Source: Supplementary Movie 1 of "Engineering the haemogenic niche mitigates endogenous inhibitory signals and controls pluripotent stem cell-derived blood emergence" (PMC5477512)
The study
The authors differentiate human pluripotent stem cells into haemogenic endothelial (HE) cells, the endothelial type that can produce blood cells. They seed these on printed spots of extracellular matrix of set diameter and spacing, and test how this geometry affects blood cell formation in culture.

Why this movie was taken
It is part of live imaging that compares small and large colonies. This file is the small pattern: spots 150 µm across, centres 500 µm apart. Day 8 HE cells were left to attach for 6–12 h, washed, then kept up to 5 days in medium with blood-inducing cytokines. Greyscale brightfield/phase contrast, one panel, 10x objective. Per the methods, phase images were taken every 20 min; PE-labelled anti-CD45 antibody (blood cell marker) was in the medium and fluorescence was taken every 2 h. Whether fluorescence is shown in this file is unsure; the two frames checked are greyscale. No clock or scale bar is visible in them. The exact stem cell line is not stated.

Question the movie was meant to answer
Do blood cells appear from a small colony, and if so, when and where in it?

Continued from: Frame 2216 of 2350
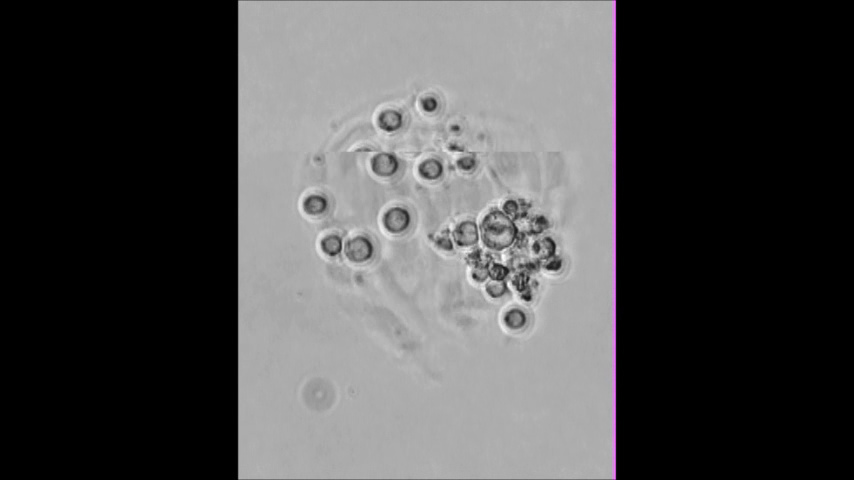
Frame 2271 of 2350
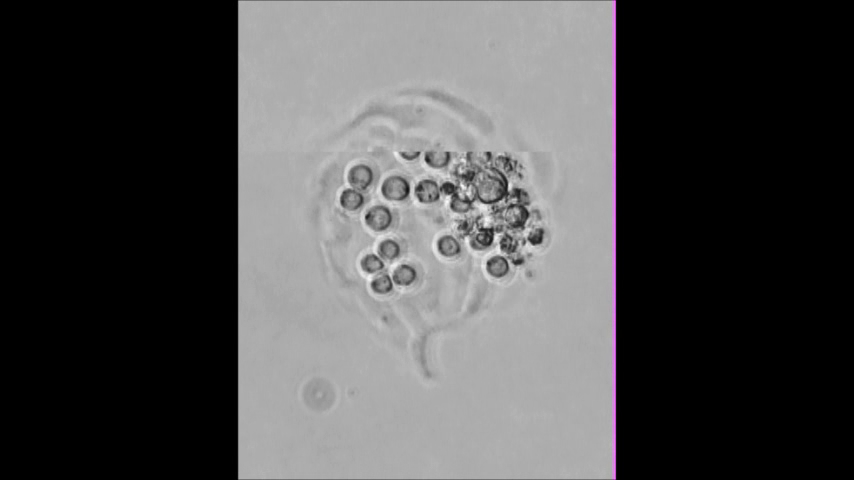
The round, blood-like cells resume dividing, giving the strongest evidence yet of a proliferating progenitor population. On the left of the sheet, two large cells of about 15 µm give way in turn to close pairs of clearly smaller ones, about 11 µm each. The second pair is flattened together exactly where a large cell had sat, as expected for new sisters. All four then lie in a tight cluster, and the two divisions come within about 40 minutes of each other. The total rises from about fourteen to sixteen or seventeen, though the seam now cuts through the upper cells.

Cells near the upper rim join the left-hand group, probably by crawling, although shared drift or transport could help. The debris mass rises, swings down and comes back up with its adherent cells, still shedding dark fragments. The large sphere becomes angular, then rounds with a crescent-like inner contour; this separates neither a phagocyte from a vacuolated dying cell.

The endothelial sheet survives: its upper rim draws into thick curved bands, and its lower margin, rounded midway, pulls out again into a stalk, as renewed tension would produce.

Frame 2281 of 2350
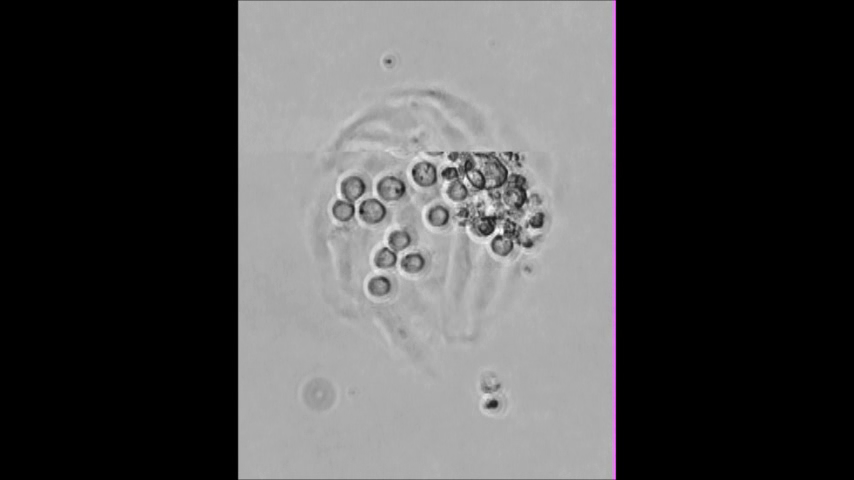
The round, blood-like cells loosen and regroup after their recent divisions, with no new division evident. One of the four small, probably newborn cells pulls away from its tight cluster while the other three stay close, as expected if sisters adhere only weakly before crawling apart. Four larger cells to their upper left draw into a closer group. About twelve to fourteen cells are clear, but this need not mean loss, because some near the upper rim have probably slipped behind the seam. No CD45 signal is evident.

The large sphere turns angular, and a smooth, lens-shaped body now lies against or within it. A vacuole, a bleb, a pressed neighbour or engulfed material would all fit. Beyond the lower margin, two touching bodies appear abruptly, one with a dense dark core like condensed apoptotic chromatin; they probably drifted in.

The endothelial stalk disappears from the lower tip as broad, lengthwise folds become visible ending in a blunt edge, so its cells probably retracted or re-spread, though detachment is possible.

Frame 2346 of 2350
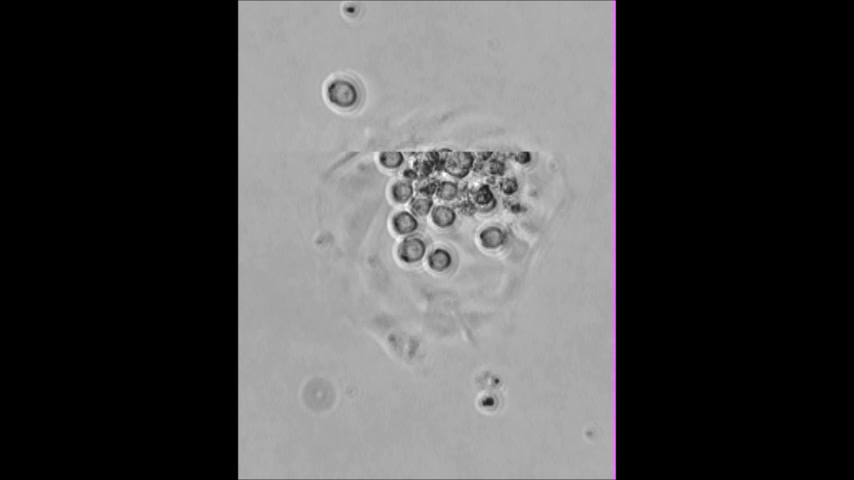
The round, blood-like cells gather into a packed group without clear new division. The loose left-hand cells first string into a chain along the side of the sheet, then press against the debris mass. Several become polygonal where they touch, as soft cells with weak adhesion would, though transport by the sheet could help bring them together. About ten to twelve remain clear, but some are hidden by the mass and seam, so loss is unproven. A large cell appears abruptly beyond the upper rim and stays nearby; it may have escaped or drifted in.

Death continues: small dark bodies join the mass, and the paler body below the colony shrinks into fragments with a dark core, as in apoptosis. The large sphere deforms and rounds up without resolving its identity.

The endothelial sheet trades lengthwise folds for curved arcs, keeping a granular cell at the lower tip. This small colony therefore hosts proliferating blood-like cells on surviving endothelium, but their local origin and blood identity remain inferred: no emergence was seen and no CD45 signal is evident.

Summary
Haemogenic endothelial cells can lose adhesion, round up and become blood; in other systems RUNX1 drives this. The movie has no clock, but each picture is held for about six frames, and some 365–390 distinct pictures at 20-minute intervals make a little over five days, so one frame is about three minutes. It carries no fluorescence, so CD45 cannot be judged either way.

From frame 1 to about 461, an adherent endothelial-like sheet filled out into a disc and kept reorganising within the matrix boundary, without turning as one body. By frame 761, large round bodies lay on it; they traced to a granular rim cell and dwindled to one sphere among fragments. At frame 1056, debris and that sphere were moving over a surviving sheet.

Smooth, haloed, blood-like cells appeared from about frame 1213 (day 2.6–2.8). They rose from three at frame 1351 to about nine by frame 1646 and eleven or twelve by 1836, stalled around 1966–2006, then reached about sixteen by 2271. Large cells of 13–15 µm were repeatedly replaced, within one 20-minute step, by two of 10–11 µm, which is strong evidence of division. These cells crawled, adhered weakly and regrouped, while apoptotic-looking cells accumulated beside them. The endothelial sheet persisted, though it became less distinct late.

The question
The movie answers only partly. Round, blood-like cells come to live and divide on a small colony, but it does not show this colony making them. The first candidate appears abruptly just outside the lower rim (about frame 1213), the second outside the lower margin and then on the sheet (1233–1237), the third well outside and then at the lower tip (1351–1357), and a fourth full-sized at the left rim (1417). Three of these four then divide around frames 1461–1489. Later arrivals are likely too (1569, 1609, 1861), alongside further division (1669, 1729, 1749, 1833–1837, 2045, 2069, 2081, 2245, 2257). The lower margin is thus where they first gather, not a demonstrated site of birth.

No flat cell is seen becoming one of these dividing cells. One sheet cell rounds up and splits around frames 601–649, but it is lost behind the image seam and could have been dying. A local origin for the first sphere, beside retracting edge cells, is not excluded. Neighbouring spots are a plausible source for the others. One small colony cannot show how size affects blood formation.

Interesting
The large sphere probably descends from the granular rim cell and, allowing for gaps at the seam, lasts from about frame 540 to the end, nearly four days. That is long for a dying cell, and its curved internal contours around frames 2006–2271 would suit a macrophage-like phagocyte, a swollen senescent cell or slow degeneration. Confidence is low, since no uptake was seen. A pH-sensitive engulfment dye, a viability dye and CD14 or CD68 staining would separate these.

The round cells divide in bursts: three of the four founders within about an hour and a half near frame 1475, although they reached the colony separately, and two neighbours within about 40 minutes near frame 2250. They may be relatives from one outside clone, or share a cue, or coincide by chance. Confidence is high for division, low for shared ancestry. Multicolour labelling, a different colour for each spot, would show at once which cells are immigrants.

The endothelial spindles repeatedly change direction, and the lower tip forms and smooths again. Shifting tension and cell crawling could drive this, and might influence who detaches. Remodelling is clear; any link to blood formation is speculative. Traction-force imaging with a RUNX1 reporter, with and without mild myosin inhibition, would test it.

